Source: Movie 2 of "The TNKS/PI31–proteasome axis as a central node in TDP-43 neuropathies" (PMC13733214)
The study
The authors ask whether disease-linked TDP-43 and the enzyme tankyrase (TNKS) affect the activity and axonal transport of proteasomes. They use cell lines, cultured mouse neurons and mice carrying human TDP-43 with the A315T mutation, with or without the TNKS inhibitor XAV939.

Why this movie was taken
It is one of four movies of the control condition, primary motor neuron cultures from the spinal cord of E12.5 non-transgenic wild-type mouse embryos, treated with DMSO (vehicle, no inhibitor) and imaged live at day 6 in vitro. Not every cell in these cultures is a motor neuron. Red is MV151, a fluorescent activity-based probe that binds the catalytic subunits of active endogenous 20S proteasomes. Single panel, spinning-disc confocal; the methods give 0.5 s per frame. The printed clock runs from 0:00 to 3:00, read as min:s, which fits 361 frames. Scale bar 15 µm.

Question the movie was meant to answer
Do the MV151-labelled spots change position along the neuronal processes over time, and if so which ones, in which direction, how far and how fast?

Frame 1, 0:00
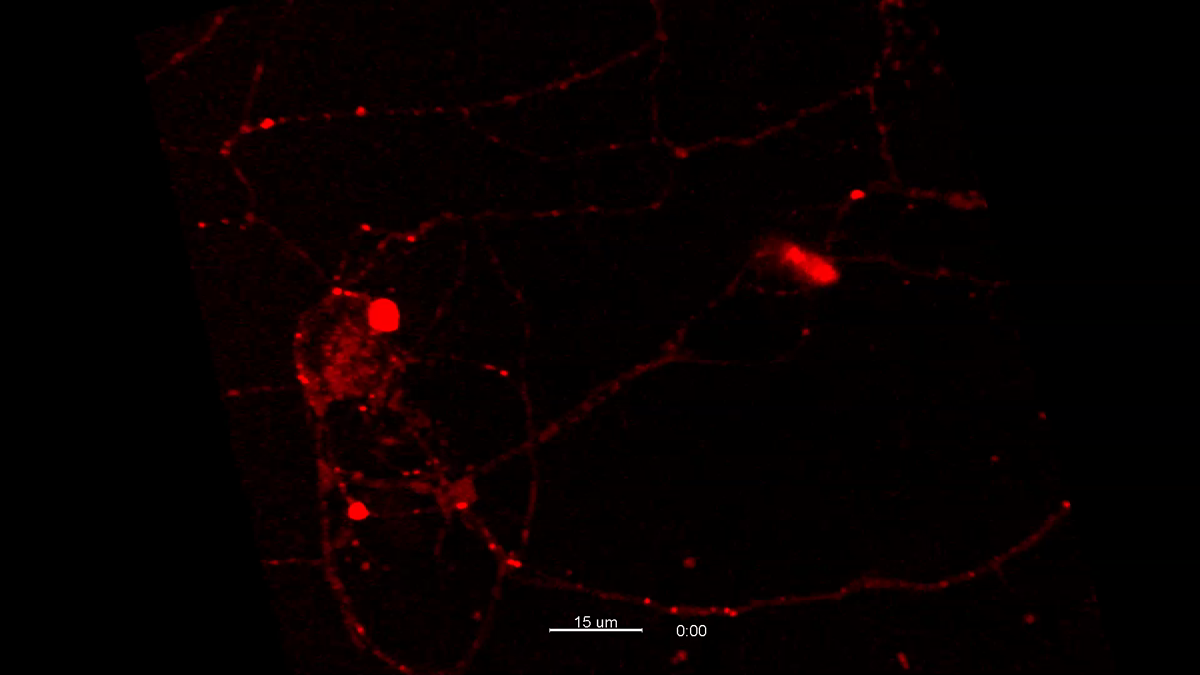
Spinal neurons in this culture keep proteins in balance far from the cell body, partly by placing proteasomes along their neurites. The 20S core cuts proteins inside a barrel of catalytic subunits. Activity-based probes of this kind bond irreversibly to working catalytic sites and thereby inhibit them [PMC6710370], so MV151 marks where proteasomes that were active at labelling now sit, not how fast they degrade. In other neurons, proteasomes are thought to spread by slow diffusion and drift, and some probably ride microtubule motors on membrane organelles: kinesins move cargo outward in axons and dynein moves it back. The movie asks which behaviour these wild-type, vehicle-treated processes show, as the baseline for TDP-43 and tankyrase experiments.

At the start, a cell body about 15-20 µm across holds grainy, diffuse probe, with a dimmer zone and brighter puncta near its edge, and thin neurites extend around it into a loose network. Along them labelled proteasomes are unevenly distributed: a weak continuous signal carries discrete puncta, some at branch points or crossings. These could be transport cargo, anchored clusters, varicosities or probe held in lysosomes. The saturated round body touching the soma is probably a dying-cell remnant or probe aggregate. One frame cannot show motion, and without an axonal marker direction can be given only relative to this soma, where a process can be traced to it.

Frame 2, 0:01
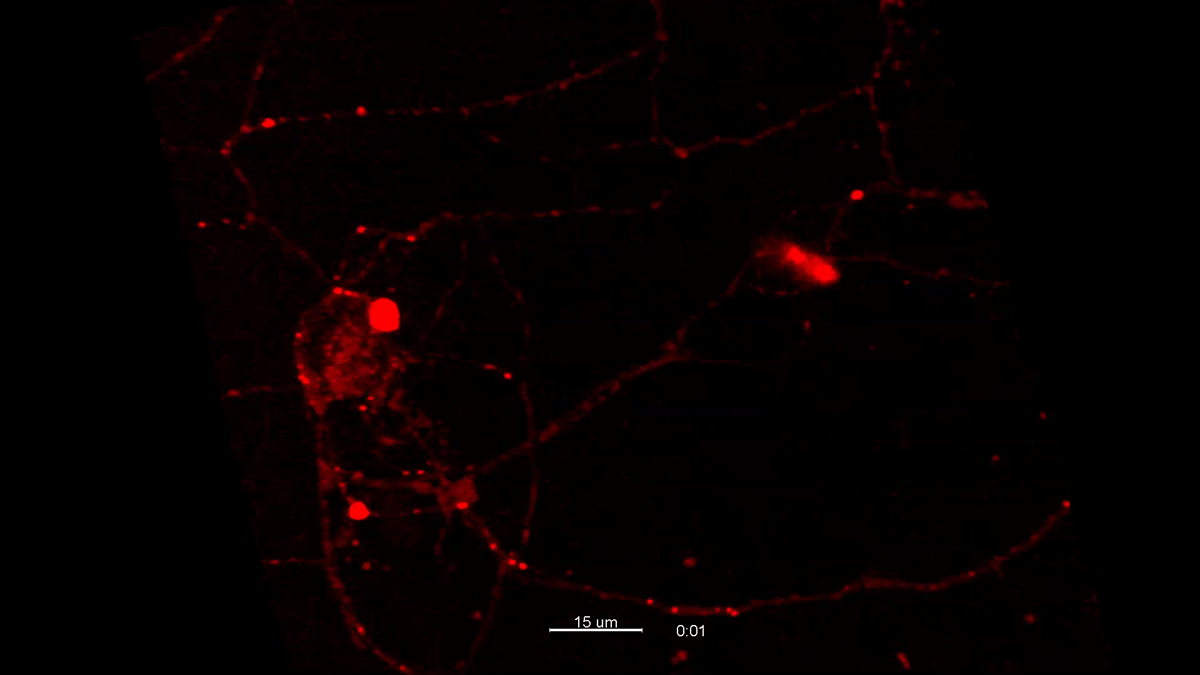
Most labelled proteasome clusters hold still over this first interval, but a few puncta shift along their neurites. A punctum above the soma moves about 0.8 µm along a thin process toward the cell body, while a bright neighbour stays in place. To the soma's side, the leading spot of a pair shifts a similar distance away from the soma and its partner does not. At the lower junction, two nearly fused spots separate as the outer one moves roughly 1 µm down the neurite. Because nearby puncta stay fixed, drift of the whole culture cannot explain these shifts.

At the stated 0.5 s per frame these steps would be about 1.5-2 µm/s, fast but possible for microtubule motors, probably carrying proteasomes on membrane cargo. The speed is uncertain: if this first interval was longer than the rest, it would be lower. One step cannot exclude a brief diffusive jump, so persistence is the test. The fixed majority suggests tethered or paused clusters. Opposite directions in different processes need not mean two motors, since microtubule polarity is unknown here.

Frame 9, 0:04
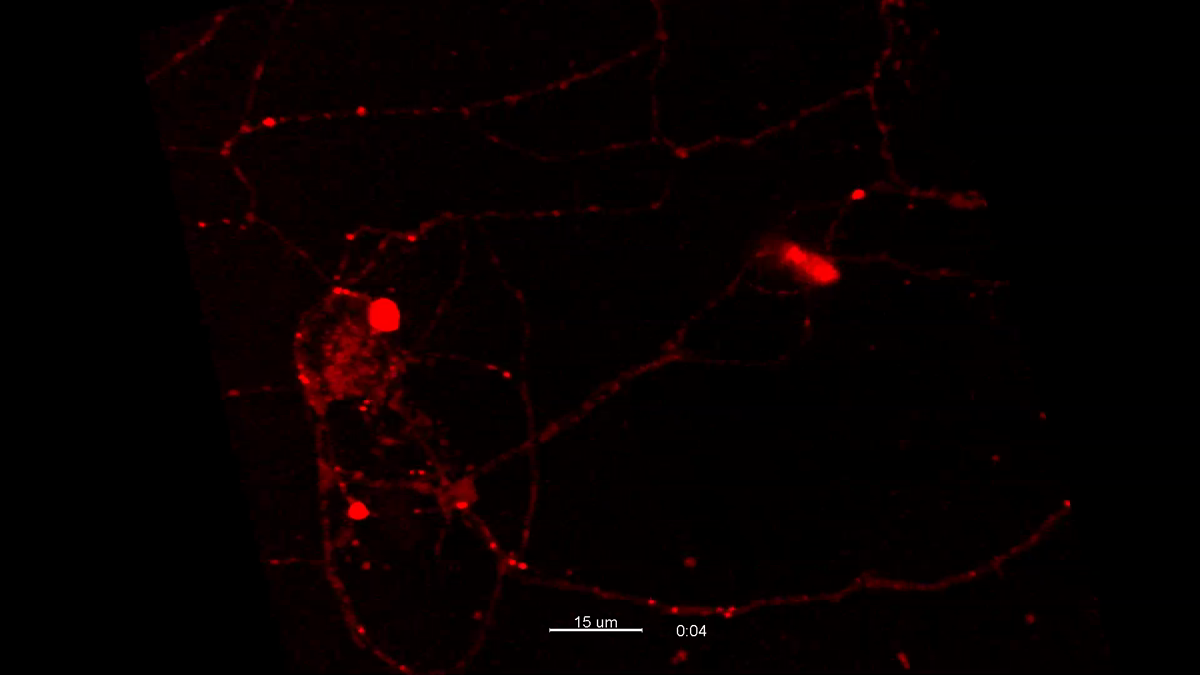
One labelled proteasome cluster is now moving persistently, which favours motor transport over a chance diffusive jump. The punctum above the soma keeps advancing at each step along its thin process, rounding the bend on the path toward the cell body. It covers roughly 2 µm in about 3 s (0.6-0.7 µm/s) with no reversal, while its bright neighbour stays put. Such a run is probably an organelle-associated proteasome cluster pulled along microtubules. Dynein is the likely motor if this process is an axon of this soma, but neither point is shown here. Some flexing of the process itself could add to the movement.

The other two early movers do not sustain their runs. The outer spot at the lower junction and the leading spot beside the soma both stay essentially in place, so their first steps were either short bursts ending in a pause or local jumps. Most other clusters remain stationary. Some faint neurites become clearer along their whole length, more likely through focus or noise than proteasome arrival.

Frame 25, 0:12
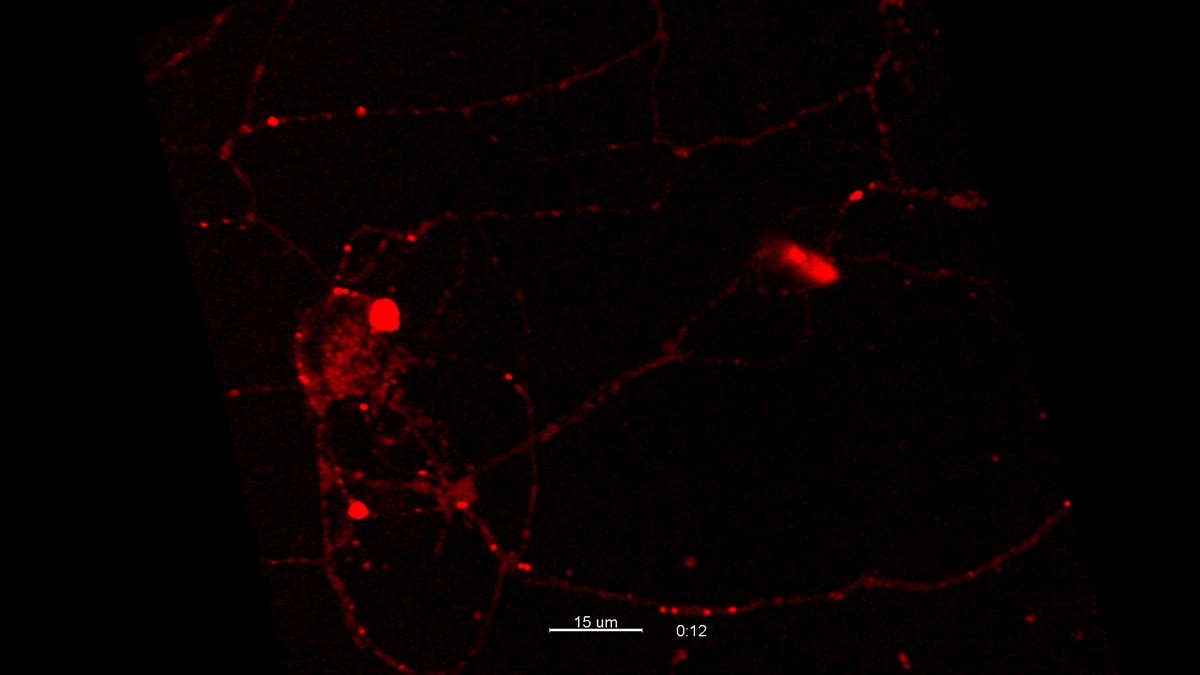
Labelled proteasome clusters now show both steady runs and stop-and-go motion. Beside the soma, the trailing spot of the pair sets off at about 0:04, slides past its brighter, parked partner near 0:09-0:10 and by 0:12 lies about 2.5 µm beyond it, entering the curved neurite. It has covered nearly 6 µm, averaging 0.7 µm/s, while the partner barely moves. A parked cluster therefore does not block the track for others. At the lower junction, the inner of the two spots closes on the outer one and stops beside it; resolution cannot separate fusion from parking side by side.

The punctum above the soma keeps heading toward the cell body but slows to about 0.2 µm/s, perhaps through weaker motor engagement or brief pauses.

Along the long lower neurite, one spot shifts about 2 µm away from the junction while a brighter one moves nearly 4 µm back toward it. They appear to cross at about 0:05, next to a spot that stays fixed, and their brightness fits crossing better than rebounding. A single visible process thus carries cargo both ways, which suggests opposing motors, mixed microtubule polarity or bundled neurites. Most other clusters barely move.

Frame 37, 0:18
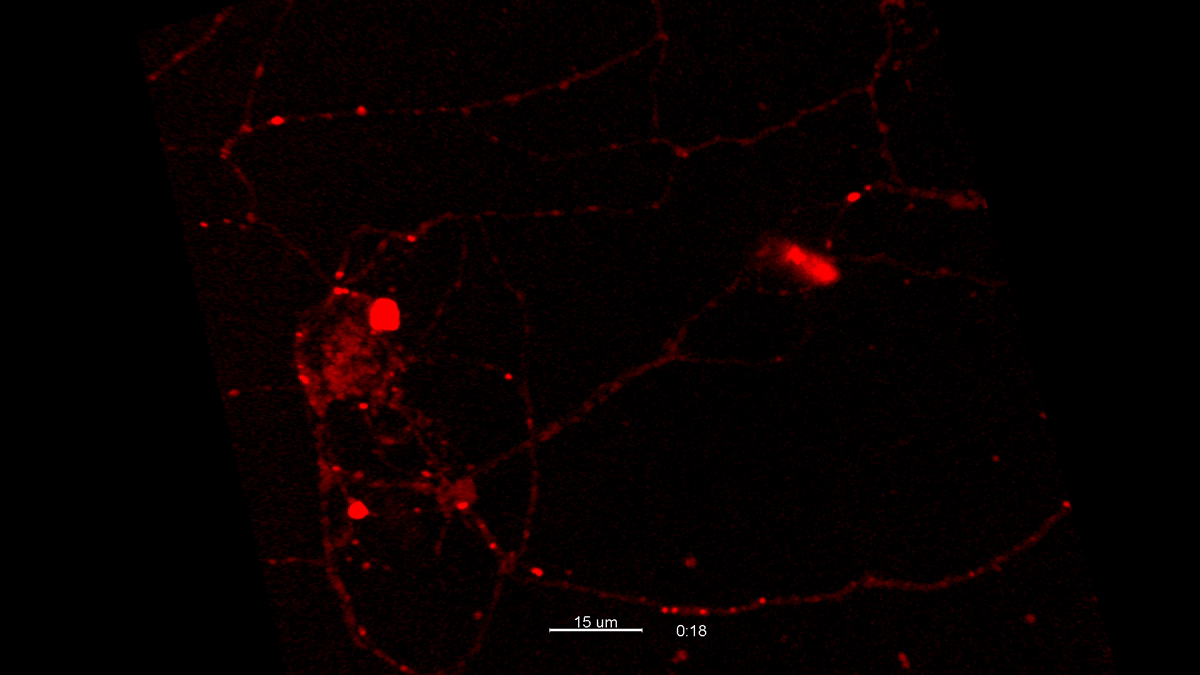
At least four labelled proteasome clusters now make sustained directional runs, which strengthens the case for motor transport. The fastest is the spot that passed the parked cluster beside the soma: it travels about 6 µm down the curved neurite at 1 µm/s, while the parked cluster stays. The punctum above the soma resumes a faster approach, covering about 4.5 µm in 6 s (roughly 0.7 µm/s) without reversing, and ends about 2.5 µm from the puncta at the soma's edge. Its earlier slowing was therefore temporary. If the process belongs to this soma, dynein probably hauls this cargo home.

The joined spot at the lower junction leaves as one body, creeping about 2 µm down the long neurite at 0.3-0.4 µm/s. This fits two clusters sharing a carrier, though two adjacent carriers remain possible. Farther along the same neurite, a smaller spot separates from its row and moves about 5 µm away from the junction at 0.8 µm/s. Its neighbours barely shift, so the neurite itself is not sliding. The brighter spot that had moved back toward the junction has nearly halted.

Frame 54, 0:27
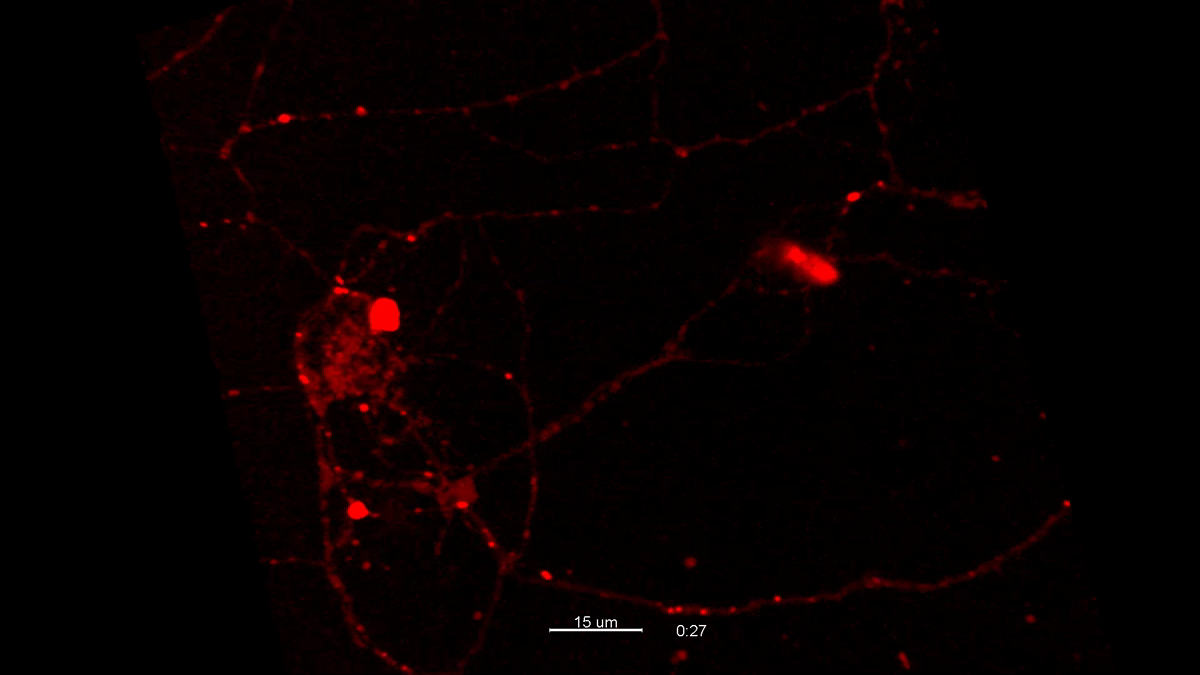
One labelled proteasome cluster makes a long, fast run while most other movers slow to a creep or pause. The spot on the curved neurite covers about 9 µm toward the lower junction at a steady 1 µm/s and passes a crossing neurite without stopping. Such speed and persistence fit a motor with few interruptions and are too directed for diffusion. Below the soma, a small spot leaves its neighbour and climbs about 6 µm toward the cell body, near 0.7-0.8 µm/s.

The punctum above the soma gains only about 1 µm and stops just short of the puncta at the soma's edge. That could mean unloading or crowding where the process meets the cell body, but it has not visibly merged or entered.

The joined cluster keeps creeping down the long lower neurite, about 1.7 µm at 0.2 µm/s. Ahead of it, the smaller runner pauses for roughly 3 s, then resumes the same way, gaining about 2.6 µm. Such slowing fits motors that repeatedly detach, or cargo dragging against tethers. A bright cluster in the upper neurite creeps 1.2 µm past fixed puncta, while the cluster beside the soma remains parked.

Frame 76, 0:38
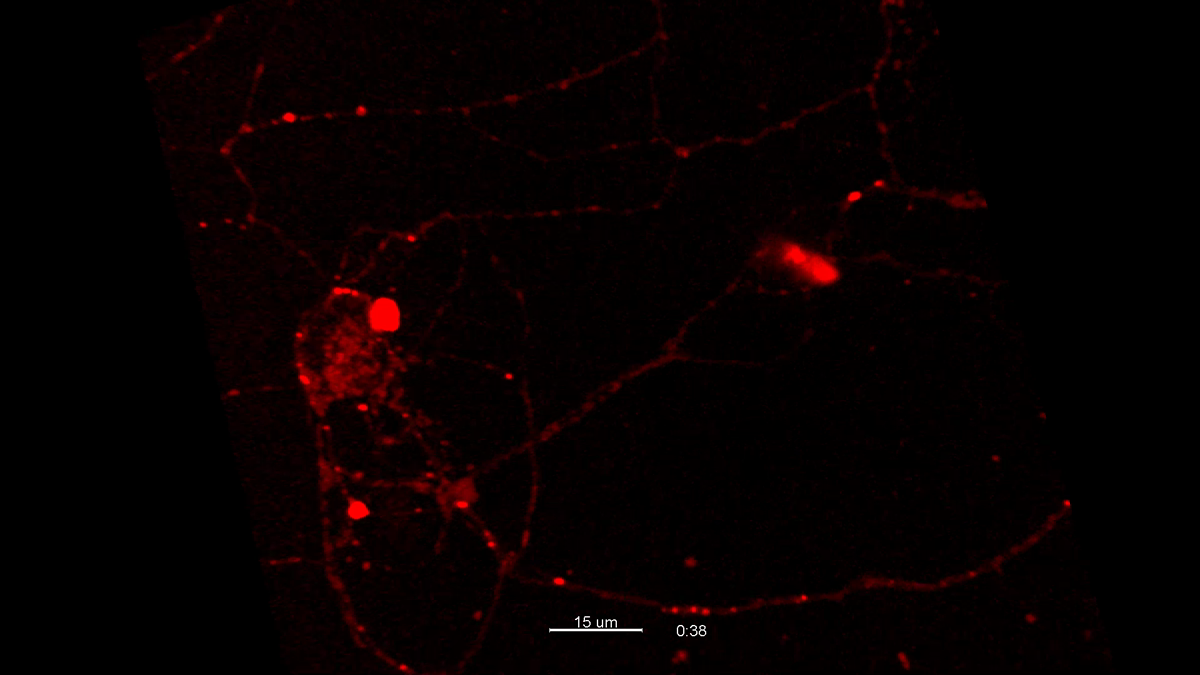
A labelled proteasome cluster now reaches the cell body's edge while others run fast or stop and go. The punctum above the soma finishes its approach between about 0:28 and 0:32, merging optically with the puncta at the soma's edge. This weakens the idea of lasting crowding there, although contact does not show unloading or entry.

On the curved neurite, the fast spot travels a further 11-12 µm at about 1 µm/s and nears the lower junction. It can be followed without a break from the pair beside the soma, so one cluster has gone about 32 µm with no reversal or long pause, as expected of a well-engaged motor.

On the long lower neurite, the joined cluster creeps another 2.2 µm away from the junction at about 0.2 µm/s. The smaller runner ahead sits nearly still until about 0:31, then gains roughly 4 µm at about 0.7 µm/s. Their different timing on one neurite points to control at each cargo, probably motor engagement or tethering, rather than bulk flow. The small spot below the soma slows to about 1 µm of net movement, and the cluster beside the soma stays parked.

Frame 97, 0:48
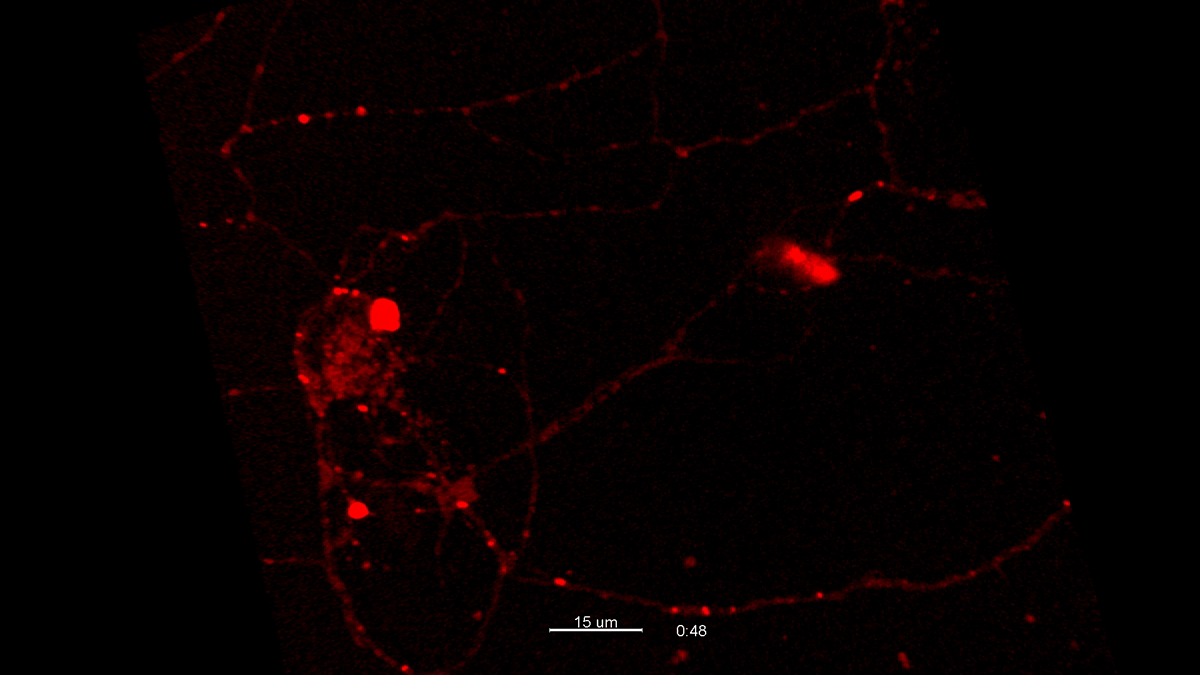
Labelled proteasome clusters keep switching between pausing and moving, and one long-parked cluster now backs up. The parked spot beside the soma shifts roughly 1.5 µm back toward the cell body, mostly between 0:39 and 0:43, then largely settles. Its net direction is opposite to that of the spot that earlier ran past it, so it may carry opposing motors, though flexing or recoil along a tether could also produce so short a step. The fast spot on the curved neurite enters the lower junction at about 0:42, slows sharply and crosses it toward the looping neurite, so this branch point slows cargo without stopping it.

On the long lower neurite, the smaller runner gains about 2.5 µm more at 0.4-0.5 µm/s, stopping by about 0:43. From there a fainter spot sets off the other way, moving about 4-5 µm toward the junction, so traffic is two-way again.

The bright cluster in the upper neurite advances about 2.4 µm past fixed puncta, near 0.2-0.3 µm/s, probably a motor pulling against drag. Above the soma, the bright neighbour that had stayed put starts inward by about 1 µm, and a punctum begins moving along the soma's edge after 0:46.

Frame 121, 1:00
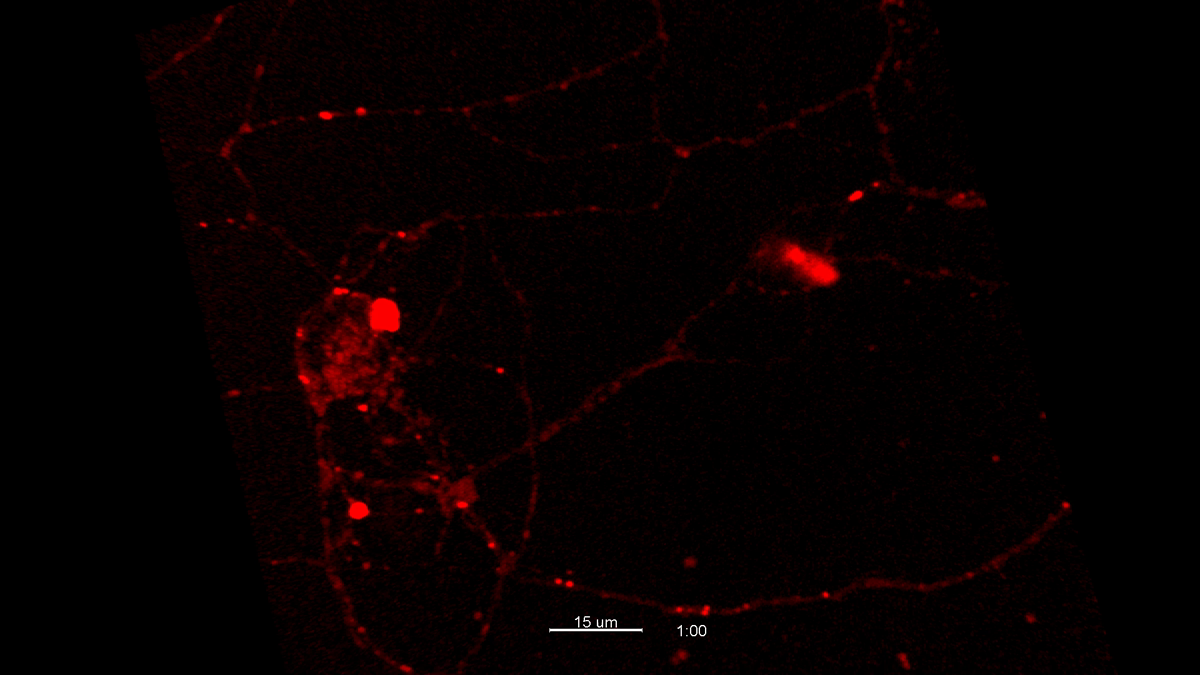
Slow but sustained transport continues in several processes. The bright proteasome cluster in the upper neurite covers about 3.6 µm (near 0.3 µm/s) without reversing. It passes weaker, fixed clusters and closes on a bright one that does not move, so the neurite itself is not sliding. A large cargo dragged by intermittently engaged motors would fit. If the bent process joining this neurite to the soma is continuous, this cargo is outbound, but that is unproven.

On the long lower neurite, the joined cluster splits by about 0:52: one spot stays, and the other settles about 1.8 µm farther from the junction. This favours two adjacent carriers over one shared carrier. The runner ahead mostly waits, while the faint spot going the other way covers about 7 µm toward the junction at 0.6 µm/s.

At the soma's edge, one punctum travels about 3 µm along the rim, fading as it meets the saturated round body at about 0:52, and another creeps some 3-4 µm along the opposite rim. Cargo therefore moves around this cell's margin, on cortical tracks or on neurites lying over the soma, rather than plainly entering it. The cluster beside the soma stays parked.

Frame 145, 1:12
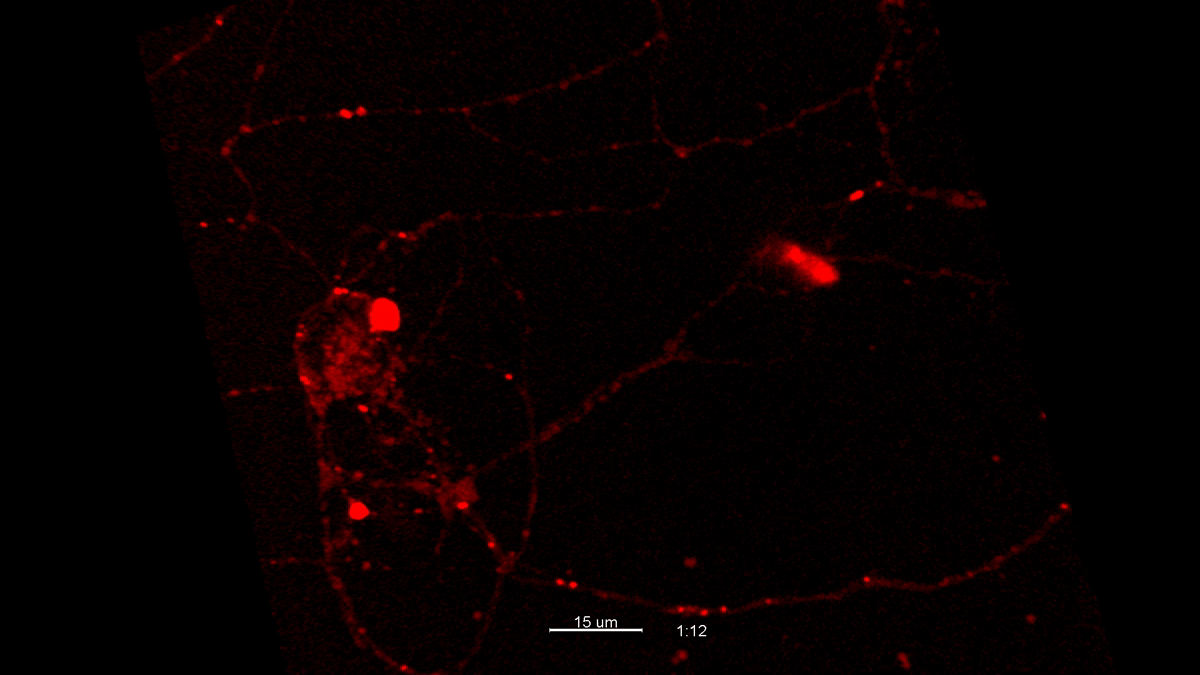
Several bright proteasome clusters on the long lower neurite now run away from the junction together, so net outward traffic dominates there for the moment. The farthest runner, which had been waiting, covers about 7 µm, near 0.6 µm/s without a long pause. Behind it, two smaller spots advance about 3 and 4 µm. The faint inbound spot meets this traffic and is lost among the bright row by about 1:03, so opposite movement is not absent. The split pair nearer the junction and the spot where the neurite leaves the field barely move, so bulk sliding is unlikely. Motors of one type on similarly oriented microtubules could explain the shared direction, though whether that is kinesin depends on unknown polarity.

In the upper neurite, the bright cluster advances another 3 µm or so (about 0.3 µm/s), then stops rather abruptly near 1:10, roughly 2.7 µm short of its fixed neighbour. Beside the soma, the parked cluster moves outward again, about 1.8 µm after 1:02. Its earlier backing up was therefore temporary, fitting opposing motors, although a flexing process remains possible.

